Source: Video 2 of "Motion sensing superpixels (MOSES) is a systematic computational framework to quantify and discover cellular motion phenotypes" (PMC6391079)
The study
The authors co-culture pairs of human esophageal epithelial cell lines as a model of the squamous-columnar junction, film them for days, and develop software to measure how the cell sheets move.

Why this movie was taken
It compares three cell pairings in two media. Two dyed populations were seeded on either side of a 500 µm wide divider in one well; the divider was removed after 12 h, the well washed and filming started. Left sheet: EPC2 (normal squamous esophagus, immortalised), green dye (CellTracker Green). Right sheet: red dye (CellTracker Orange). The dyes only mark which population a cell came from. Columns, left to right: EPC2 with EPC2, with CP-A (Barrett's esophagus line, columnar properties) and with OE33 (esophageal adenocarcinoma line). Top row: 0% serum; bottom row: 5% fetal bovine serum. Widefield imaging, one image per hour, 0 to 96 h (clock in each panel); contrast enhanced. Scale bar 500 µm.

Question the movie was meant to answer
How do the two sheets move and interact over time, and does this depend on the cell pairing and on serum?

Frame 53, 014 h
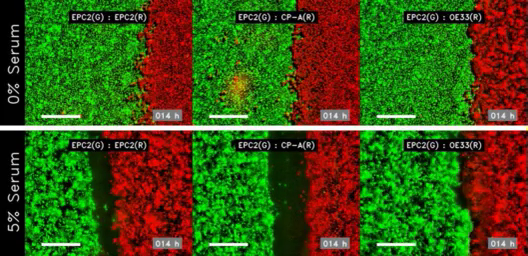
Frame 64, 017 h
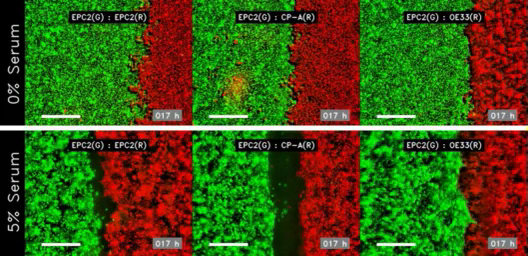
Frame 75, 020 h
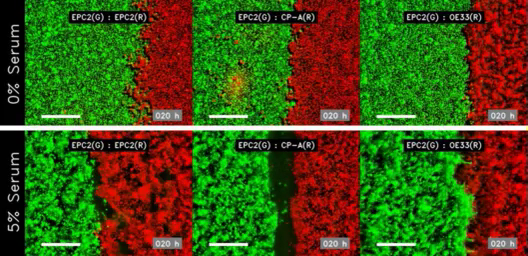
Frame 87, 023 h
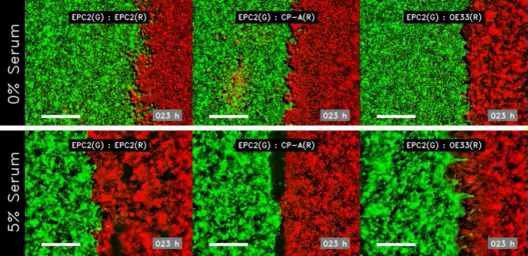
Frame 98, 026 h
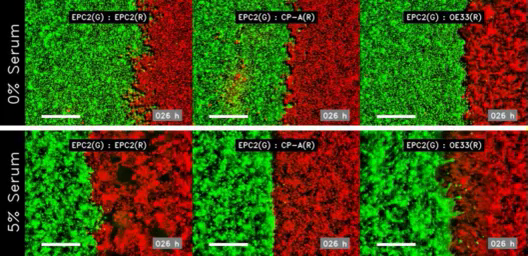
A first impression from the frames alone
A reversal of motion travels through EPC2 from its deep interior to the front, soon after first contact with OE33. Seen: EPC2 surges toward OE33 until about 14-17 h. Cells more than a millimetre back stop and turn at about 15 h, the turn spreads toward the border at roughly 250-300 µm/h, and the front recedes only after about 21 h. First apparent contact with OE33 is low on the border at about 14 h, so the distant turn starts within an hour or so of it. Simple pushing by OE33 predicts the opposite order, with the border turning first. Inference: a contractile or dewetting-like transition inside a cohesive sheet, a mechanical wave, or a pull from outside the field could start it. Background for the inference: serum makes EPC2 clump in every serum well, and in other epithelia cohesive contractile sheets can retract from substrate when tension beats traction. The near coincidence with contact may be chance, because this is one well.

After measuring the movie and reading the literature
Cell sheet's reversal starts behind its front
In one serum well, a normal oesophageal cell sheet surged towards a cancer cell sheet and then turned back, the turn starting about a millimetre behind its front and reaching the front about 3 hours later; four other sheets of the same cells also surged and reversed, three of them without cancer cells, but none showed that order across the sheet.

The cause could not be tested: there are no force data, no EPC2-alone well, and the far edge of this sheet is out of view. What follows is one well, with one other movie measured.

Seen. With serum, EPC2 facing OE33 surges to the border and then turns back, starting deep in the sheet. Flow and a separate cross-correlation agree. Cells about a millimetre behind the front turn at 15.4 h, mid-sheet at about 17 h, near the front at 18.2-18.4 h. The interior turn travels frontwards at 240 µm/h (207-302, within this well). Drift is excluded. Within 200-300 µm of the border the order is not clean: some bands turn earlier there. First contact looks nearer 11-13 h than 14 h.

Before turning, the interior shortens from 814 to 622 µm; the turn re-extends it to 748 µm. This release of compression does not look like a push from the border. The re-extension does not last, however (700 µm at 23 h), and the speed of the OE33 front itself was not measured.

Does it need OE33? Probably not. In Video 6, 4 of 4 EPC2 sheets surge and reverse, and 3 of these face no OE33. But the rear-first order is not reproduced: 0 of those 4 show it across the sheet. The one facing OE33 turns front first, 11.8 h at 1900 µm and 19.3 h at 100 µm. One CP-A sheet facing CP-A does turn rear first. In the main movie, 2 other green EPC2 sheets in serum do not surge.

Dark gaps open and refill on the outer side of 3 of 4 EPC2 sheets in Video 6, so sheets can come loose at the far side. But in two of the three the gap is largest after the turn, and those sheets do not turn from the gap inward. A loosened far edge starting the turn here is therefore only a possibility (about 0.3). A serum-dependent surge and recoil, not specific to OE33, is my best reading (about 0.5).

The source paper plots this in Figure 3A, in apparently the same well, without comment in the passages read. It leaves open whether EPC2 retracts or OE33 pushes. Several supplements stayed unopened when calls ran out. Nearest opened papers: serum-triggered displacement of keratinocyte sheets (PMC9371707) and velocity waves running front to rear (PMC5990758). What is left is one rear-to-front reversal in one well: a modest, unrepeated case.

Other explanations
1. OE33 pushes EPC2. For: the one other EPC2:OE33 well turns front first, 11.8 h at 1900 µm to 19.3 h at 100 µm. Against, in this well: the interior turns rear first, under extension. The low OE33 speed (1-4 µm/h) was measured only in an outer band, not at the dim OE33 front, so it is weak evidence. As cause of the distant turn 0.1; as contributor to the later slow retreat it stays open.
2. OE33 contact signals a distant turn. For: contact (about 11-13 h) precedes the turn (15.4 h). Against: 3 of 4 other reversing EPC2 sheets face no OE33, and the other OE33 well has the opposite order. 0.12.
3. Intrinsic oscillation of a confined sheet. For: a second pulse about 17 h after the first, same direction. Against: fewer than two cycles, confinement unseen. 0.15.
4. Ordinary front-launched velocity wave. Against: those run front to rear (PMC5990758), this one rear to front. 0.1.
5. Drift, focus or display artefact. Against: a check. Under 0.03.

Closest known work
Nearest opened: PMC9371707 (passages), human keratinocyte sheets: serum after quiescence gives a burst of contractile tension, then large sheet displacement, in the model from edges to centre. Same: keratinocyte sheet, serum, large displacement. Differs: no second sheet, and no travelling reversal in the passages read; quiescence was not established here.
PMC5990758 (passages): velocity waves run from the front backwards, period about 2 h, about 10 µm/min; its introduction cites force propagation in collisions of two layers. Same: travelling velocity waves over about a millimetre. Differs: opposite direction, about 2.5 times faster, and reversal only relative to the mean motion.
PMC6391079 (source, passages): plots the well, no comment on order in the passages read.
PMC4109844 (not opened; a check summary): waves of coordinated migration.
Left as new: one well in which a reversal crosses the interior from rear to front. Eph/ephrin deformation waves and active dewetting are remembered leads not retrieved by checks.

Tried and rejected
Drift and optical-flow artefact rejected. Straight-line speeds over the full width gave 442 µm/h (whole height) and 497, -282 and 359 in three row bands, because of near-border crossings; the quoted 240 µm/h uses only the interior and crossings from 13 h on, a choice made after seeing them. My first draft said the Video 6 turns coincide with the largest gap; they mostly precede it, so the far-edge idea was lowered. The first Video 6 run gave no output and was repeated. Outermost turn times of 10.3-10.5 h for EPC2:EPC2 green are a brief slowing; the kymograph turns there at about 32 h. OE33:OE33 shows only slow motion (up to 24 µm/h) and no clear reversal. Dark-gap fractions in a check are per mille although labelled percent, and rest on one brightness threshold.

